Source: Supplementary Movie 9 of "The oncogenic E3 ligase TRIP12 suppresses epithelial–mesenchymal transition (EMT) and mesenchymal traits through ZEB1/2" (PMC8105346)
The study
The authors deplete or overexpress TRIP12 in the human breast epithelial line MCF10A and examine cell adhesion genes, cell shape and migration. They also test whether the transcription factors ZEB1 and ZEB2 are involved, using siRNA.

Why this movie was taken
It is the control siRNA half of a pair; the other movie shows the same line treated with siRNA against ZEB1 and ZEB2. The cells stably express an shRNA against TRIP12 (shTRIP12-2) and received a non-targeting siRNA (siControl). A dense layer in serum-free medium with additives was scratched from top to bottom with a 10 µL pipette tip, washed, and imaged live. Single panel, greyscale transmitted light, no fluorescent marker and no cell tracks drawn. 10X magnification; the red scale bar is 100 µm. Images were captured every 0.5 h; no clock is printed, and the time of the first frame after scratching is not stated.

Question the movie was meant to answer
How do TRIP12-depleted cells given control siRNA move, individually and as a group, after the layer is scratched?

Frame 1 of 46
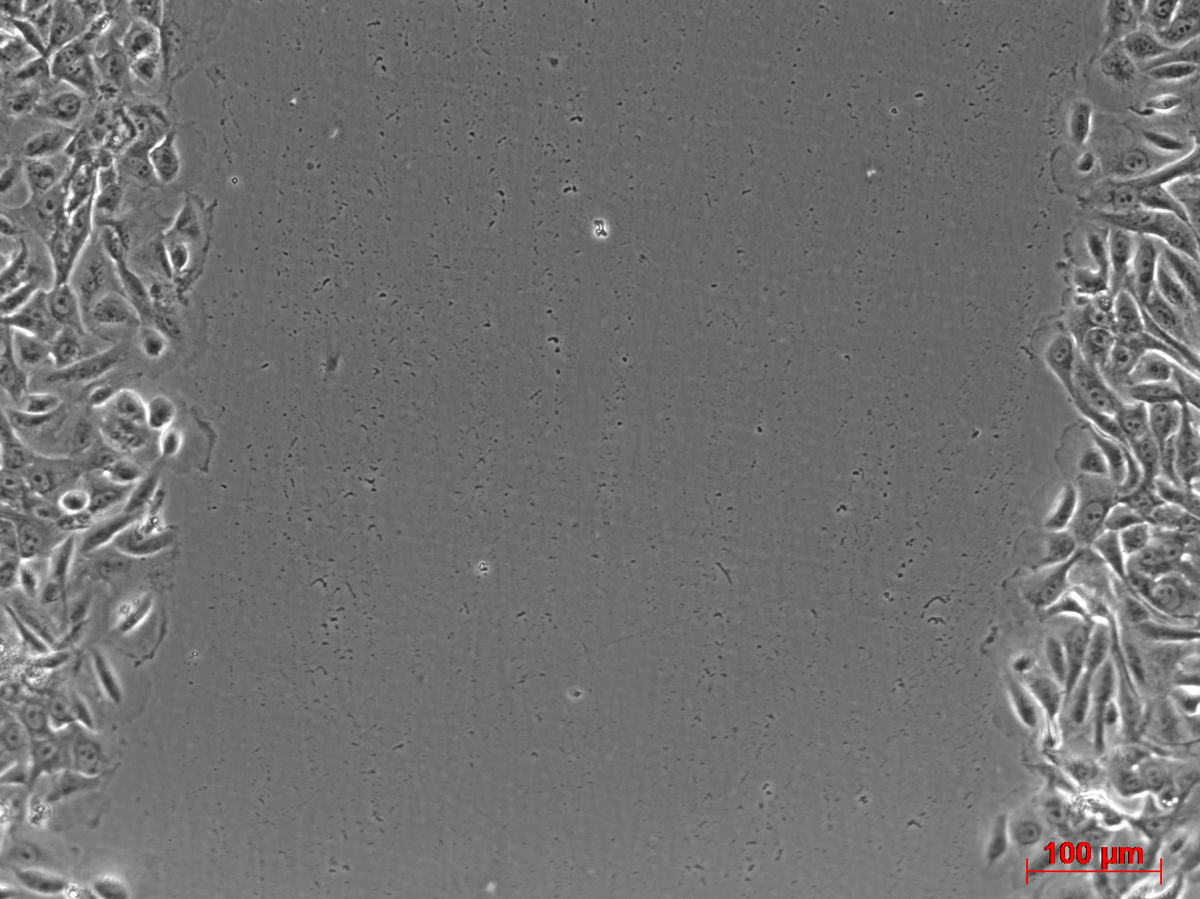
Two sheets of MCF10A breast epithelial cells face each other across a scratch about 600–650 µm wide. The wound has removed their neighbours and left open substrate on one side. In such epithelia, edge cells answer lost contact by building Rac- and Arp2/3-driven lamellipodia toward the space, while E-cadherin junctions couple them to followers so that the sheet advances together. Here TRIP12, a ubiquitin ligase, is depleted. ZEB1 and ZEB2, known from other work to repress E-cadherin and loosen epithelia, remain untargeted because the siRNA is a control. The movie therefore asks whether these cells move as a coupled sheet or as individuals.

The edge cells have already begun to respond: several on both margins spread broad, thin lamellae into the gap, some with dark, ruffled rims, so some time has probably passed since scratching. No cell has yet entered the open centre. Behind the margins, compact polygonal cells mix with many spindle-shaped ones, and some sit loosely against their neighbours. That could reflect partial loss of epithelial character after TRIP12 depletion, but crowding or stretching by the scratch could also elongate cells, and one frame cannot tell. The few bright, rounded cells may be dividing or damaged.

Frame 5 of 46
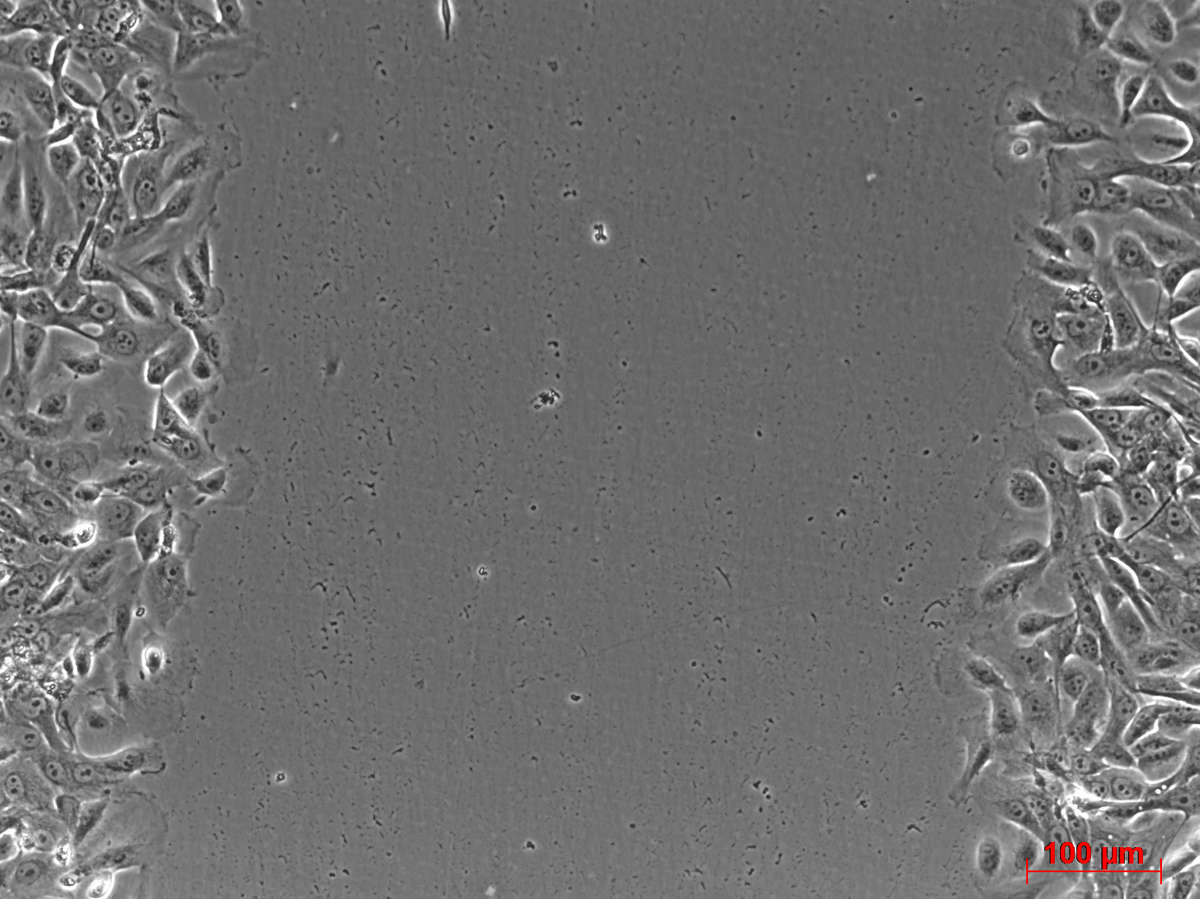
Both margins have moved into the wound by crawling, with nuclei and cell bodies following the lamellae. Over these 2 h, the fronts advance roughly 30–45 µm at many points and the gap narrows by about 60–80 µm. Rac-driven protrusion and new substrate adhesions probably pull the edge cells, but the front is uneven: individual cells push ahead at different times, some with fan-shaped lamellae and one low on the right margin with a narrow process. They still touch the layer, and none has visibly detached.

Behind the right margin, tightly packed spindle cells lying along the wound spread wider and flatten, losing much of their bright rim and showing clearer nuclei. Some of their earlier elongation was therefore probably crowding rather than a fixed mesenchymal shape. They also shift relative to one another, suggesting loose coupling, though junctions are not labelled.

A rounded body appears in the open wound, then elongates in place; it is probably a floating cell that landed and attached, not an escaped edge cell.

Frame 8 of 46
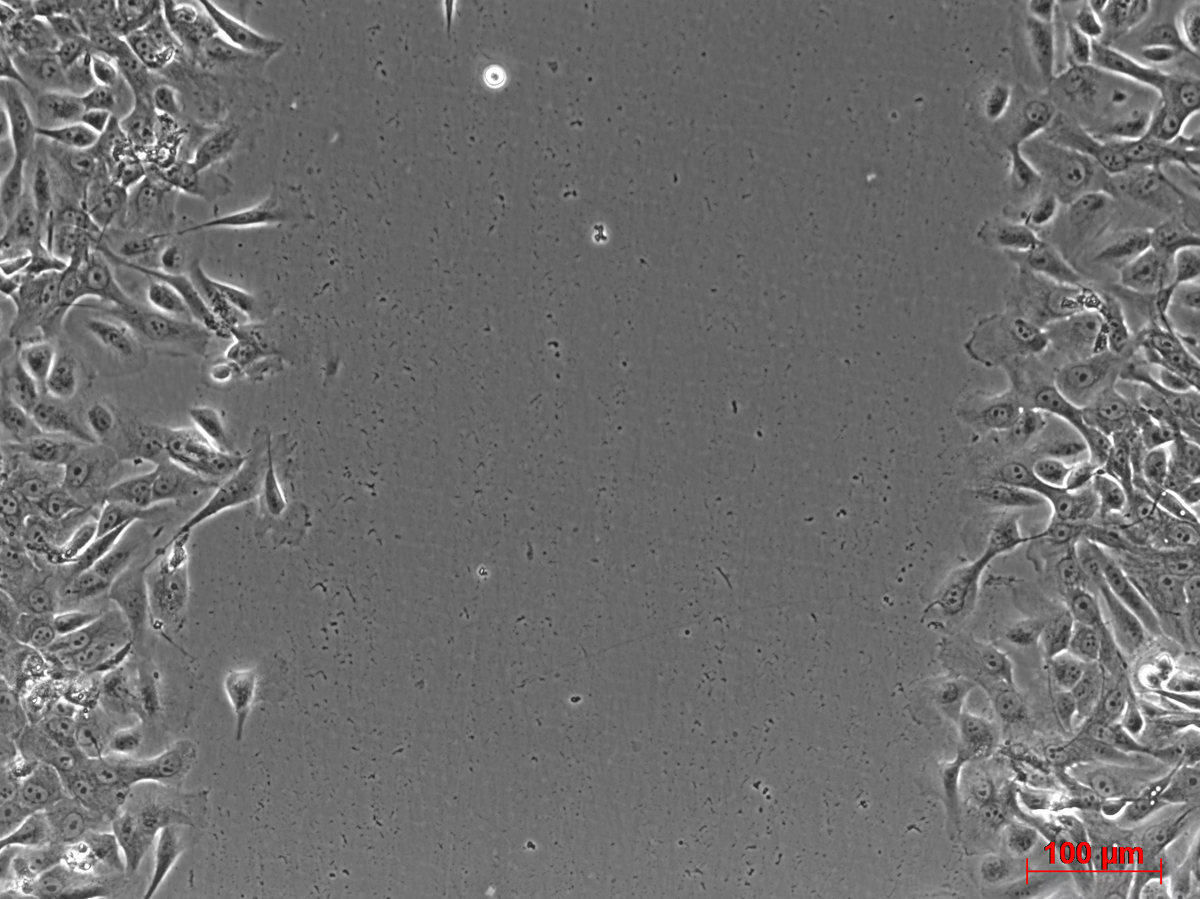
The left margin is now giving up individual cells as well as advancing as a sheet. A cell that sat at the edge 1.5 h ago crawls about 65 µm into the wound and now stands alone, with a lamella in front and a narrow tail behind, so the last visible contacts have parted. This is the first clear separation from the layer; the earlier note saw none.

Other cells go ahead but keep contact. One leader pushes out, then swings its lamella toward a new direction, while a follower stretches behind it with a long rear process. A cell higher on this margin trails a similar tail, and one on the right margin stays joined by a narrow stalk. Slow rear release or surviving junctions could both draw out such links. Nearby edge cells barely advance, and a clear space widens behind the left front. Cohesion therefore looks loose, which fits weakened adhesion after TRIP12 depletion, but without unmodified cells for comparison the cause stays open.

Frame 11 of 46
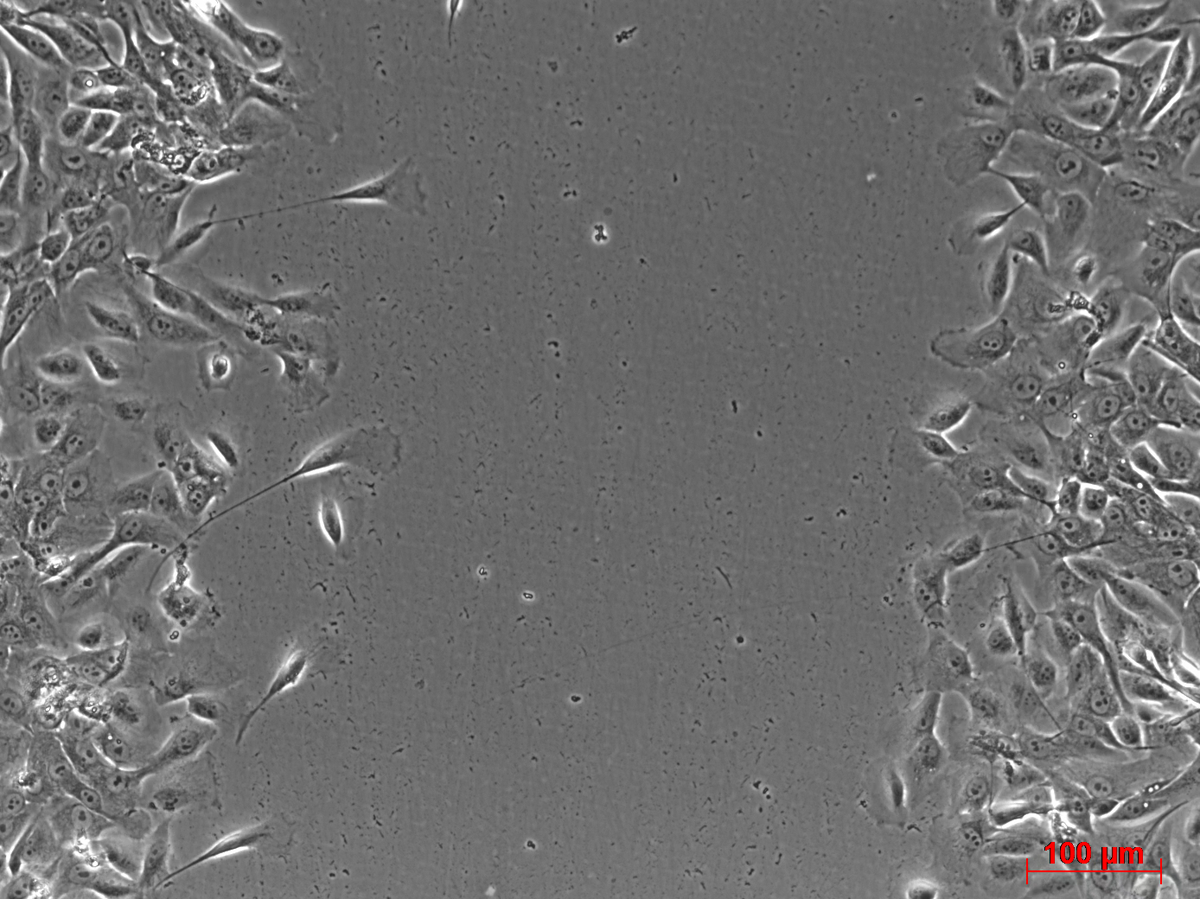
The left margin is breaking up into fast single cells, because fronts advance faster than rears let go. Two cells carry their bodies about 80–95 µm into the wound in 1.5 h behind fan-shaped lamellae, and their tails thin into threads roughly 100 µm long or more. Probably Arp2/3-driven protrusion pulls ahead while adhesions at the tail, or leftover cell contacts, resist myosin-driven retraction. The upper thread reaches a follower that has become spindle-shaped along it, so a junction or simple guidance could still link them.

Leadership also changes: the follower noted earlier overtakes its leader, which loses its broad lamella, narrows and ends up isolated. The overtaken leader has not slowed; it still covers about 50 µm in 1.5 h, much as before, but turns along the wound rather than across it. Its polarity has probably been redirected, while the former follower simply moves faster. The cell that detached first crawls on alone, and another low on this margin now pulls out on a tail.

The right front advances more modestly, about 20–30 µm in places, with most cells still touching, so cohesion varies across the same wound.

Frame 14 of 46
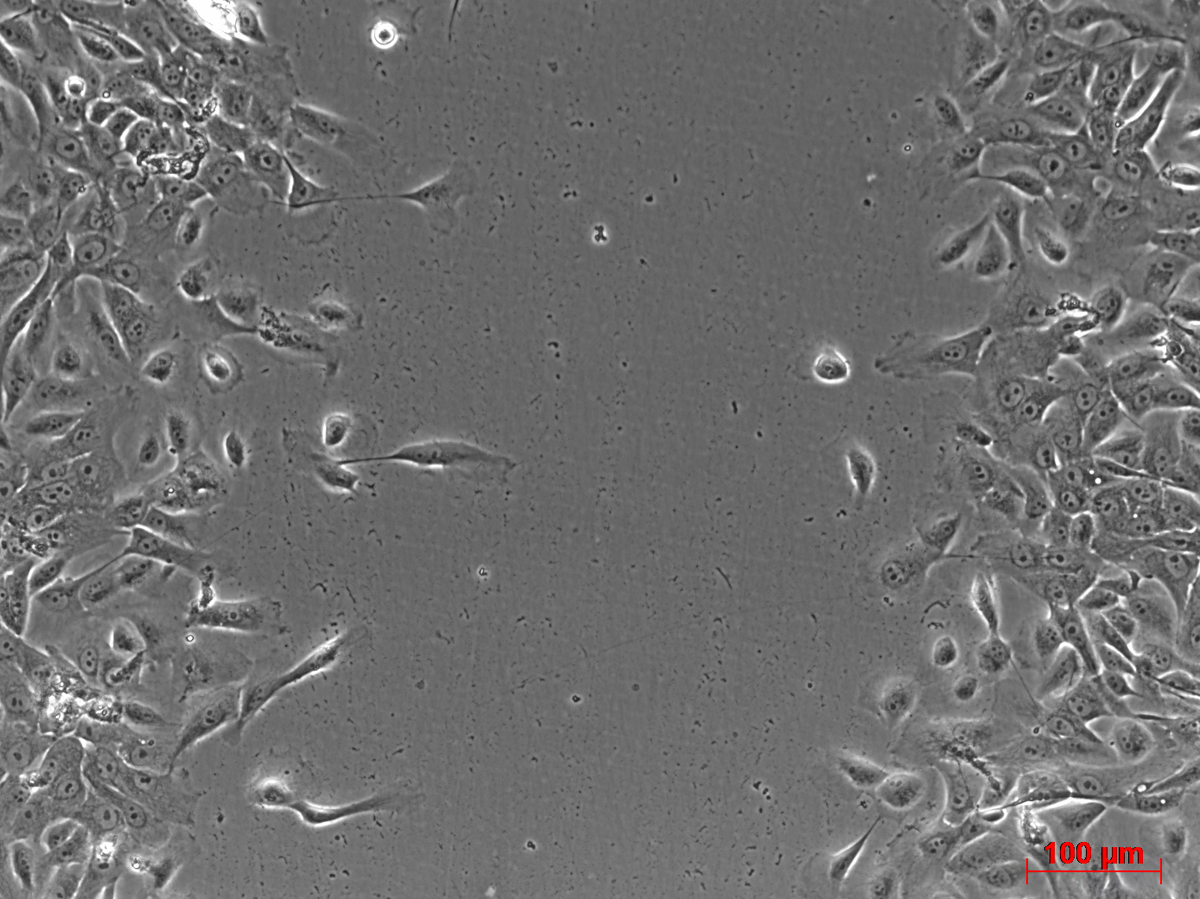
Both margins now shed single cells, so the loose cohesion noted on the left extends to the right side. There, two touching edge cells draw apart until only a thin stalk links them; then each breaks free, one compact and rounded, the other a spindle whose tail is the last part to leave the layer. They end about 95 and 60 µm from where they began 1.5 h earlier. Lower on this margin, neighbours also separate into small rounded cells.

Rear release looks abrupt compared with forward crawling. The central left leader drags its tail until the last half hour, when most of it retracts as the broad lamella narrows. Probably rear adhesions gave way under myosin tension.

Separation is not permanent: followers catch the rears of two lower left cells. The upper leader leaves its first follower behind while another cell reaches its thread, so a lasting junction with that first follower is unlikely. One bright, round cell near the upper left edge may be entering mitosis or weakly attached.

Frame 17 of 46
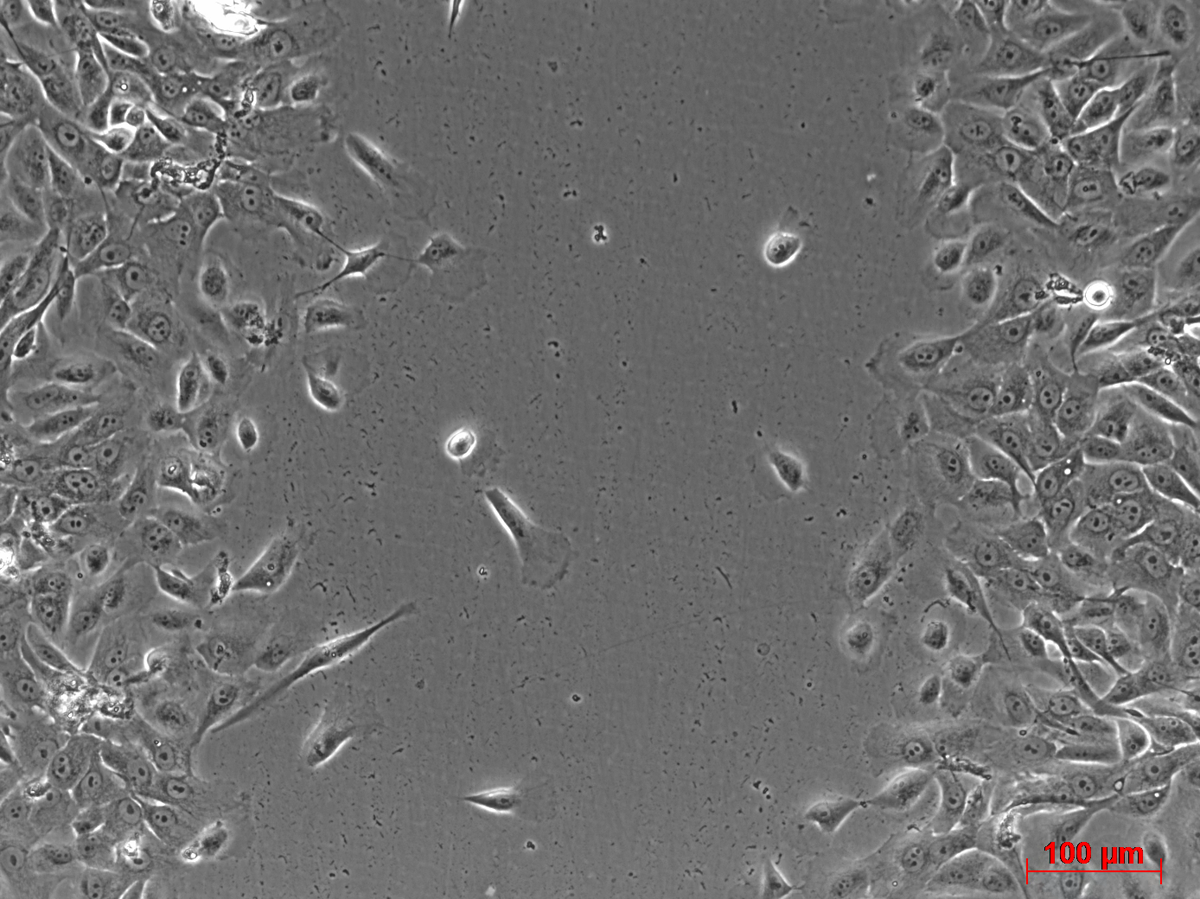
Leaders and followers are becoming independent migrants, and losing contact lets each set its own direction. In the lower left pair, the follower spreads while still joined to the leader's tail; within the next half hour that tie is gone. The leader has then covered about 120–130 µm in 1.5 h, while the follower turns aside and re-forms its lamella along the wound, at a large angle to the leader's path. Rac activity may have shifted as the contact was lost, but this is a turn rather than a clear reversal, so it is only weak evidence for contact inhibition of locomotion. The central leader likewise swings off along the wound as its compact follower lets go and crawls on alone. The early leader it had overtaken, still single, doubles back and crawls about 65 µm along the left front. On the right, one freed cell curves parallel to the wound rather than crossing it, so open space does not fully dictate direction.

Detachment is not uniform. The upper leader gains little ground, moving instead about 40 µm along the wound while its follower closes in and shortens the thread. A lower left spindle stretches to roughly 180 µm, its front narrowing and its rear still held.

The bright round cell noted earlier vanishes within half an hour, leaving no daughters, so it was probably loosely attached or floating, not mitotic.

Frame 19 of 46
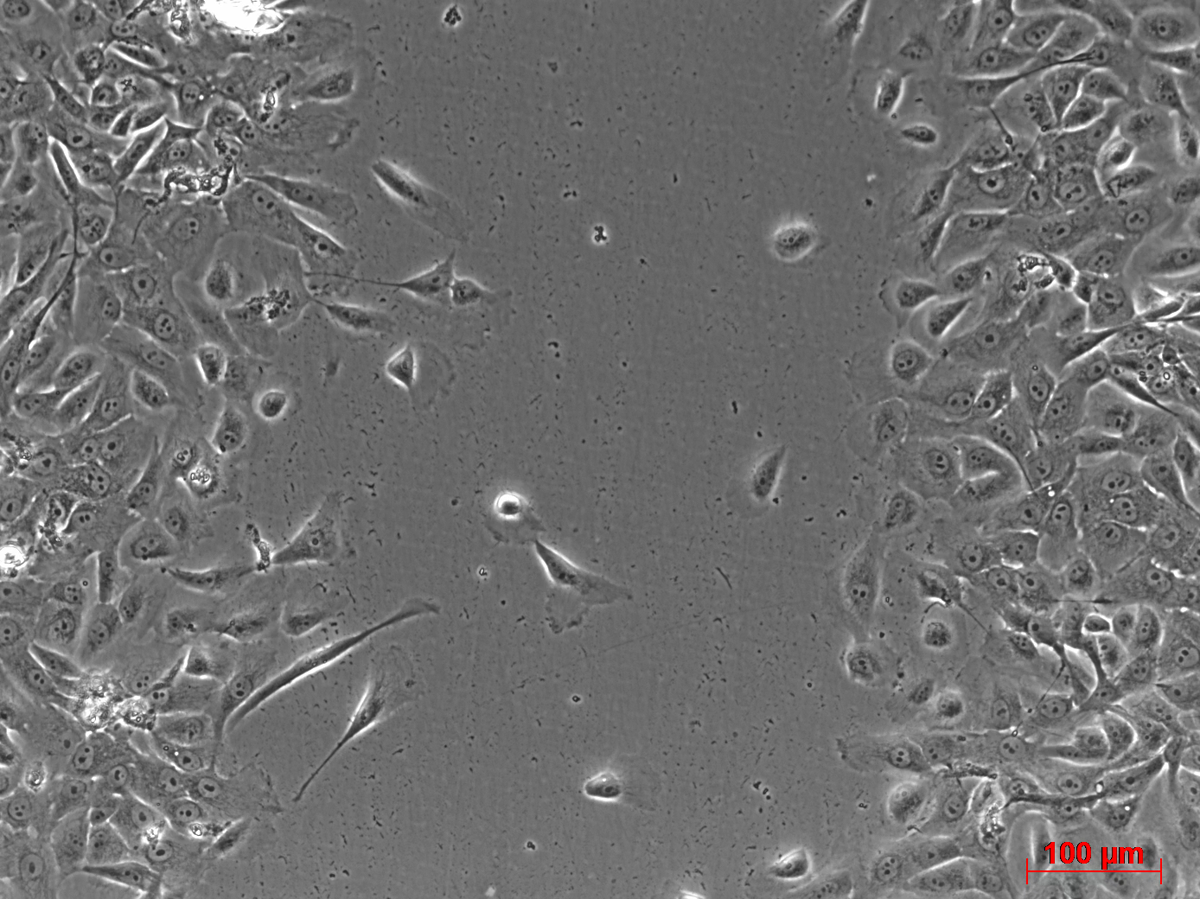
The freed cells are independent but not permanently apart: some meet again while crawling. The compact cell that had let go of the central leader travels about 60 µm in 1 h and touches its rear, so the independence noted earlier was temporary. Around this contact, the leader's broad lamella splits into two lobes, probably because Rac activity is competing between two directions; contact or spontaneous turning could cause this. The upper follower also catches its leader, trailing a long tail.

Rear release again sets cell shape. The lowest left leader loses its tail within half an hour and becomes compact, yet keeps a steady pace, about 80 µm in 1 h. Its former follower moves forward while its rear draws out into a thin tail, and the long spindle barely advances.

Behind the right front, a cell that had rounded up divides: it is two cells half an hour later, and both daughters are re-flattening among their neighbours by the end of the hour. This is the first clear division, and it adds cells to the layer without freeing any. Nearer the wound, a stalk joining two edge cells breaks and one moves off. Two earlier escapees stay nearly in place, one flattening and the other rotating, so detachment alone does not ensure directed migration.

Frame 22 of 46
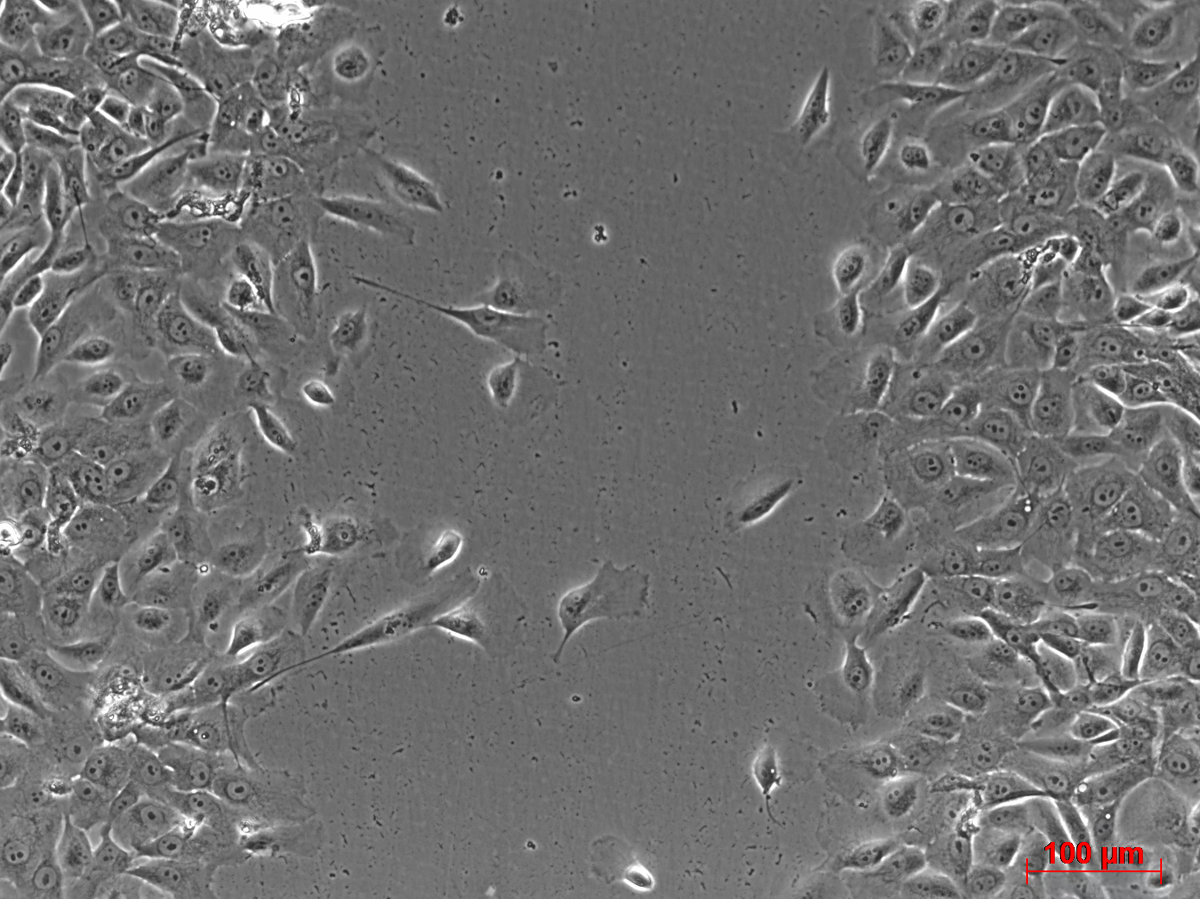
Contact now redirects cells more than it joins them. The compact cell leaves the central leader's rear and crawls about 50 µm back toward the left layer. The leader first follows its lobe pointing along the wound, then within half an hour turns that front into a tail and builds a broad lamella on the opposite side. This fits contact inhibition of locomotion followed by a Rac–RhoA polarity switch, although spontaneous repolarization is also possible.

The open space does not hold cells apart either: one right-side escapee crawls back and rejoins its margin. On the left, the upper pair advances with a third cell now touching it, and the former follower, after its tail retracts, meets the long spindle's front. That spindle's nucleus finally moves forward, about 65 µm, while its rear thins.

The lowest leader covers about 125 µm in 1.5 h and nears the right margin, so single cells cross the wound well ahead of either sheet.

